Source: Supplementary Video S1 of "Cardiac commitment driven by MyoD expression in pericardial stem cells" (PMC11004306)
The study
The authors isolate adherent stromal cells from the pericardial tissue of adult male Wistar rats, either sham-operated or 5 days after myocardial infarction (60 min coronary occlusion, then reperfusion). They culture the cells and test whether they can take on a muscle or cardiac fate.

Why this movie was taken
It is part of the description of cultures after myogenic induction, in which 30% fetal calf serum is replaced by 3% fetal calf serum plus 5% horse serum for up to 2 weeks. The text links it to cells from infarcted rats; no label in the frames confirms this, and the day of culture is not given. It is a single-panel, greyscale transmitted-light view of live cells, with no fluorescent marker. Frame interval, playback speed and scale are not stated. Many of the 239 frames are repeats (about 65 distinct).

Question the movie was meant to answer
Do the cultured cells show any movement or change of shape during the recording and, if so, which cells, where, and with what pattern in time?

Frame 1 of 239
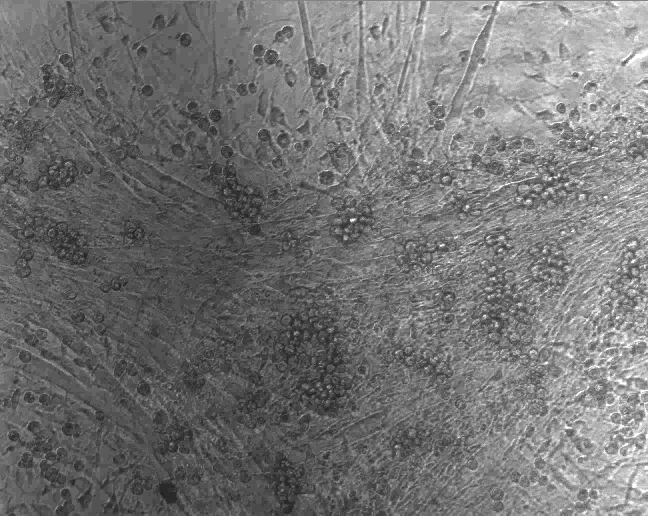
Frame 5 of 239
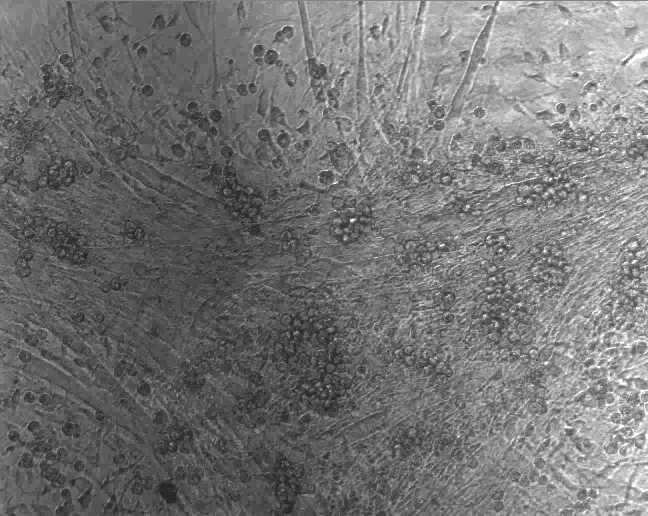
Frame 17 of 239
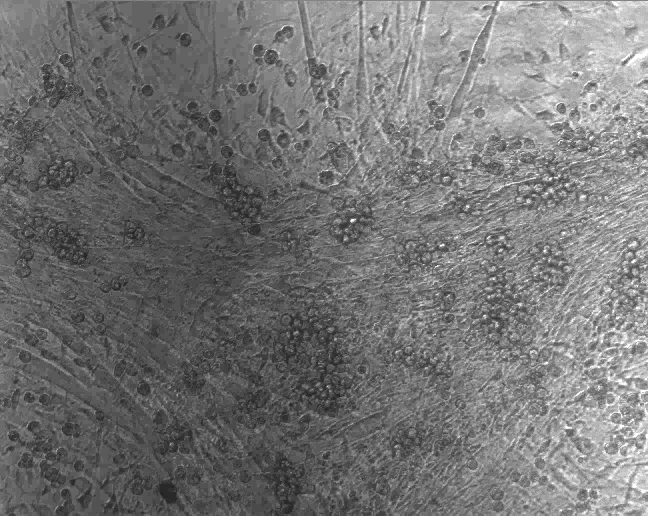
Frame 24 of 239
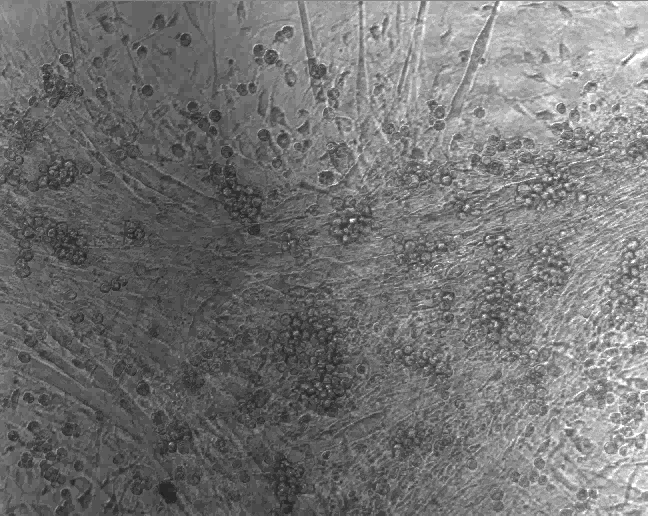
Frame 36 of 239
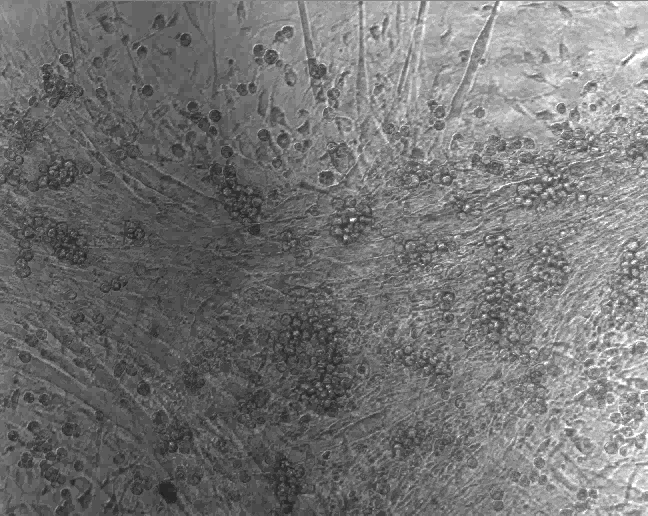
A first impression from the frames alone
Adult pericardial stromal culture contracts cyclically at several separate sites. Seen: several places move, return to rest and move again along the same paths, while nearby single cells on bare areas stay still; opposed movements occur inside one bundle. This excludes dish drift and migration. Known: calcium-driven muscle-like cells shorten and relax this way, and tonic stromal traction does not. Inference: the culture contains several foci of functional contractile cells. The background predicts neither beating nor multiple foci. Whether the cells arose from stroma or were carried over as muscle or cardiac cells from the original tissue cannot be told.

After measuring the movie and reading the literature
Heart-lining cell culture twitches with more than one rhythm
In one filmed dish of cells grown from rat heart-lining tissue, cell groups twitch repeatedly and do not all keep the same time; the paper already reports the rhythmic twitching, but not the different timings.

What could not be tested comes first: with one movie, no drug, dye, marker or control, and an unknown frame rate, the cause of the movement and the identity and origin of the cells stay open.

Muscle cells betray themselves by twitching: a brief pull and a return, repeated along one line. The question was whether this culture of rat pericardial stromal cells does so at several separate places.

It twitches. The file holds 65 distinct images. Flow tracking recovered a synthetic shift, and none of four control areas exceeded 0.3 px in any sample. The thick straps at the left jumped in 16 events, all 16 in nearly the same direction and all 16 near rest at the next sample. Kymographs show it directly. Drift, focus change or migration cannot give this pattern.

Not everything keeps the same time. The left straps are near-regular, about 13 file frames apart. A thin strap at the margin fires in bursts: 8 of its 12 active samples occur with neither the left nor the right group, and the left straps then deviate by at most 0.15 px. Two different timings are therefore well supported (about 85%). A third is less sure (about 65%). The right-hand bundles move in 9 events, 3 without the left, but 6 coincide, and two of the three solo events fall where the left is silent or skips a beat. A common pacemaker with dropped or unsampled beats is a serious rival. A slow fourth component shares 4 of 11 samples with left events and is not cleanly separate.

The first reading therefore needs narrowing. Its 'several foci' cannot be counted from moving places: the lower-right and far-right bundles drew together in 9 of 9 events, like two ends of one contraction, and the middle sheet follows the left straps, dragged or coupled.

Contraction of muscle-like cells is the best explanation (about 93%), inferred from motion. The paper's Tnnt2-positive striated cells and drug-sensitive firing support it but come from other dishes. Cardiac or skeletal type, converted or carried over, cannot be told.

The main point is not new. The paper cites this video for 'spontaneous rhythmic contraction' in some cells, and earlier papers of the same line describe it. Different timings in one field are not mentioned or plotted in any of the five figures. Rat adipose stromal cells are already described as beating independently before they fuse and synchronise. What is left is a small descriptive addition: in this one field the twitching is not a single synchronised rhythm.

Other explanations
1. Drift, vibration, focus or compression artefact: under 2%. For: keyframe steps near frames 100 and 200. Against: those steps are about 0.05 px in the bare area, while twitches are local and differently timed; the four control areas have no sample above 0.3 px.
2. Tonic traction or migration: about 3% for the brief twitches. Against: 16 of 16 L events return by the next sample. It remains possible for the slow component.
3. One pacemaker driving L and R, with dropped or unsampled beats: about 35%. For: 6 of 9 R events coincide with L; R spacing is about twice L's; a solo R event at 89 falls in L's gap. Against: p = 0.11; R at 176 and 188 is off L's beat.
4. One pacemaker for everything, including S: about 10%. Against: 8 of 12 S samples have neither L nor R; 8 of 16 L events have neither R nor S.
5. Skeletal-type versus cardiac-type cells: cannot be told. Bursting and separate timing would suit myotubes; authors offer Tnnt2 and drug responses for cardiac, and found genes of both programmes.
6. Carried-over muscle or heart cells versus converted stroma: cannot be told; no lineage label.

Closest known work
Nearest for the phenomenon: PMC11004306 (source, opened) reports this video as rhythmic contraction.
Same line of work: PMC10872698 (passages opened), MI-pSC 'partially developed spontaneous beating activity' with a video; PMC6090634 (passages opened), WT1-positive pericardial adipose stem cells in 3% FCS + 5% horse serum contract spontaneously, with cTnT striations. Retrieved passages do not mention separate foci.
Nearest for separate timing: PMC5290532 (passages opened), rat adipose stromal cells on gelatin hydrogel: 'spontaneous and independent beating' of individual cells, concurrent after fusion; independent calcium waves. Same idea; different tissue, substrate and medium.
PMC7810870 (passages opened): mouse adipose stromal cells, synchronised within a beating cluster.
PMC5095645 (passages opened): rat skeletal myotubes contract spontaneously; electrical independence expected of mature myotubes, but concomitant bursts in most cultures.
LEFT AS NEW: only the description that one pericardial field holds at least two differently timed movements, one near-regular and one bursting.

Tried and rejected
Every named site as an independent focus: rejected.
Two ICA components: drift and keyframe steps, not biology.
2:1 coupling of R to L: not established. Circular p was 0.06 and 0.11 once the repeated sample was merged.
Full independence of R from L: not established either (two of three solo R events fall where L is silent or skips).
Slow component as a clean fourth source: not established (4 of 11 samples are L events).
Far-right and lower-right as perfectly one event: mostly, but r = 0.74 and frame 188 moves mainly the far-right end.
Left straps and right-mid sheet closing on each other: rejected; they separate by 1.05 px.
S regularity within bursts: weak (p = 0.03 after a wide period search).
Beat rate in Hz: not possible.
Literature on skeletal cells mistaken for beating cardiac cells: no direct match.

